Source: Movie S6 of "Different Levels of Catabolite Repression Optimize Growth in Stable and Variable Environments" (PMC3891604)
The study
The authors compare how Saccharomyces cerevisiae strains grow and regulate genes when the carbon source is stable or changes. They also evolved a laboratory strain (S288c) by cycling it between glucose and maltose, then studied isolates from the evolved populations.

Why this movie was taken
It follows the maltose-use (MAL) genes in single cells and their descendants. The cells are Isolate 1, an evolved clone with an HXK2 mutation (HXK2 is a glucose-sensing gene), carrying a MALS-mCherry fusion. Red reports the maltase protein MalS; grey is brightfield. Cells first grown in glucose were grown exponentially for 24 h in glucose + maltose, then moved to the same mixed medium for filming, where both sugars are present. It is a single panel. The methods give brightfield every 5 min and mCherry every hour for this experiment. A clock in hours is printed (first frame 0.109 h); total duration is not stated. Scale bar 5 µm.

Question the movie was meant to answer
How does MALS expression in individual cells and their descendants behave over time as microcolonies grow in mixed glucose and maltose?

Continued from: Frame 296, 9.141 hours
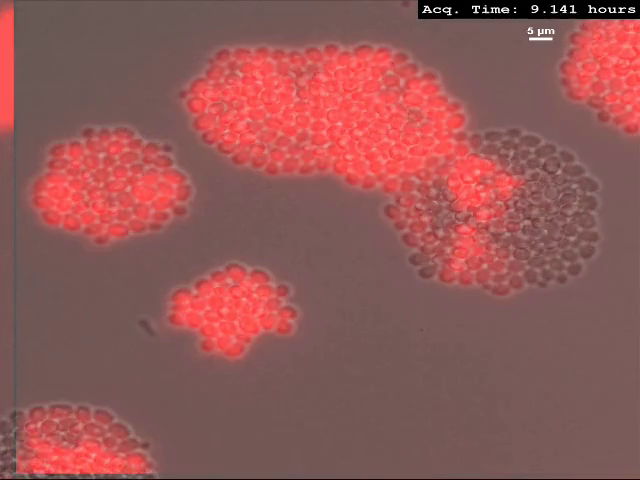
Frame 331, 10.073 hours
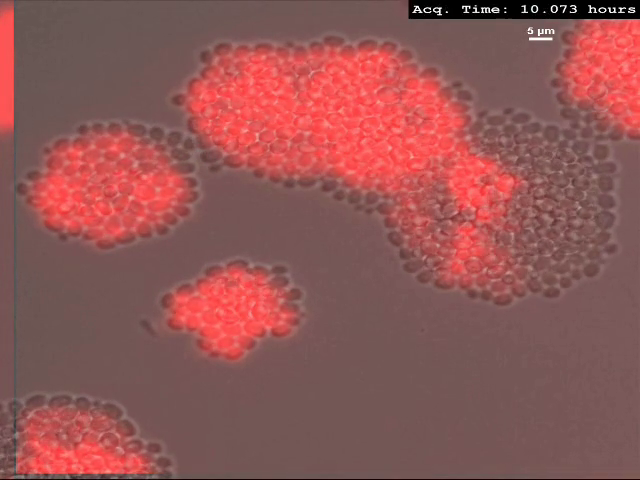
Yeast in both MAL states keep budding, and growth has brought more colonies into contact. From about 9.8 h, buds and daughters crowd the gap between the ON colony at the right edge and the OFF-founded colony, and by 10.1 h the two meet along its darkest half. This is a second natural test: if these low-MalS cells stay dark beside ON neighbours, inherited state again explains MAL expression better than local sugar. The left-hand ON cluster also reaches the large ON colony.

Over these 56 minutes the colonies spread to only about 1.2 times their area (left-hand and small ON clusters) or nearly 1.3 times (OFF-founded colony), against nearly 1.4 expected from a two-hour doubling. This continues a gradual slowing of outward spread, from doubling in just under two hours at 3–4.5 h, rather than a sudden change. Cells squeezed out of the layer could explain some of it, but the small, less crowded ON cluster has slowed as well, so growth itself may be declining in both states, perhaps as sugar falls.

The mCherry pattern is still the 9.1 h reading. The dark rims and bridging cells are unsampled, not switched off.

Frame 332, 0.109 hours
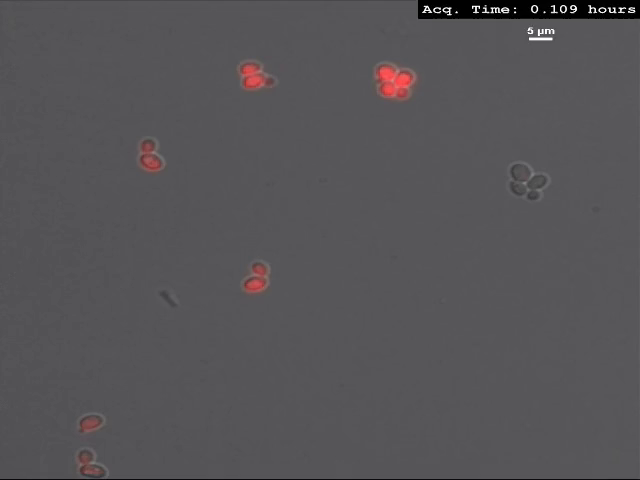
The movie has looped back to its first frame, so the yeast have not lost their daughters or MalS. Seeing the founders again lets us compare them with the colonies they became.

Every group that began MalS-positive and stayed in view gave a colony still largely ON at the last reading, about 9.1 h. The brightest four-cell cluster and its three-cell neighbour founded the large merged colony. The weakly labelled pairs also founded strongly labelled colonies, so low initial MalS did not mean a failing ON state. The one OFF cluster founded the mosaic colony, part induced and part still dark. The colony at the right edge is absent here because it had not yet entered the field; it was barely labelled when first sampled at 1.6 h but ended among the brightest, so nearly a whole colony can climb to ON.

Change in this field therefore runs mainly from OFF or weak toward ON, and no lineage clearly switches off. That fits positive MAL feedback, probably favoured by weaker repression in the HXK2 mutant and perhaps by falling glucose. Only one fully OFF founder was followed from the start, so its switching rate cannot be generalised. The higher later background also prevents comparing absolute MalS levels closely between the start and end.

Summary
In S. cerevisiae, maltose brought in by its transporter acts as the inducer that lets MalR switch on transporter and maltase (transporter feedback is positive, while maltase destroys inducer; PMC6211830). Glucose opposes this loop, and the HXK2 mutation probably weakens that repression. At 0.109 h, most founding groups contained MalS at varied levels, while one cluster had none detectable. Both kinds budded throughout; colony area doubled in just under two hours at 3–4.5 h and outward spread then slowed gradually. Readings near 1.6, 3.1, 4.6, 6.1, 7.6 and 9.1 h repeatedly found MalS in daughters of ON cells. Its average level in the fully visible ON clusters was nearly constant from 1.6 to 3.1 h while they nearly doubled in area, so synthesis kept pace with dilution. In the OFF colony, one large cell rose from a trace at 1.6 h to the most labelled cell at 3.1 h and led a patch of about five clearly induced cells at 4.6 h. That patch strengthened by 6.1 h, when a weaker second group appeared; by 9.1 h about half the colony expressed MalS. The other half stayed low, even beside ON cells. A colony entering at the right edge was barely labelled at 1.6 h but climbed to full ON. Dark colony rims between readings were unsampled growth, not repression.

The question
The movie answers partly. It shows clearly that MAL expression persists within growing ON microcolonies: the frames at 4.770, 7.640 and 9.141 h show MalS in descendants of the groups labelled at 0.109 h. It also shows that OFF is long-lived but not fixed, because one OFF-founded colony becomes a mosaic, faintly from 3.1 h and clearly by 4.770 h. Clustered brightening and a sharp dark boundary at 9.141 h favour inherited regulatory state with positive feedback over a uniform sugar response. Companion films agree: the same strain started uninduced (Movie S7) switches on in similar sectors, whereas the ancestor after mixed-sugar growth (Movie S8) stays near background even though its background rises. The evolved genotype therefore matters, and the rising background does not by itself report MalS. Cells were not individually traced, only one fully OFF founder was followed from the start, and fluorescence was sparse. Switching rates, loss of expression in single cells and the share due to HXK2 alone therefore remain unresolved.

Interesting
1. Induction is sectored. One patch began near a single large cell by 3.1 h and strengthened through 6.1 h, while a second was weak until 9.1 h and other relatives stayed low. One ancestor of each patch may have crossed a feedback threshold; I am moderately confident. Lineage tracing with frequent MalS imaging, under constant sugars in microfluidics, would separate inheritance from glucose depletion.

2. The OFF colony spread slightly faster early: from 1.7 to 5.9 h its area doubled about every 1.7 h, against about 1.8–2.1 h in the four fully visible ON colonies. This could mean a modest MAL cost, but there is only one OFF colony, part of it was inducing, and founders differed in size and cell-cycle stage, so confidence is low. Timing many divisions in ON, OFF and MAL-deleted cells would test it.

3. Weak colonies climbed at different speeds. The right-edge colony went from barely labelled to among the brightest, while in the lower-left colony the bottom cells brightened from 4.6 h and the upper cells only later, without first dimming. Separate founders may have started at different distances from the feedback threshold, rather than some cells lapsing. Confidence is moderate for the rise and low for its cause because both colonies touch the image edge; tracking founders with a fast-degrading MAL reporter would help.

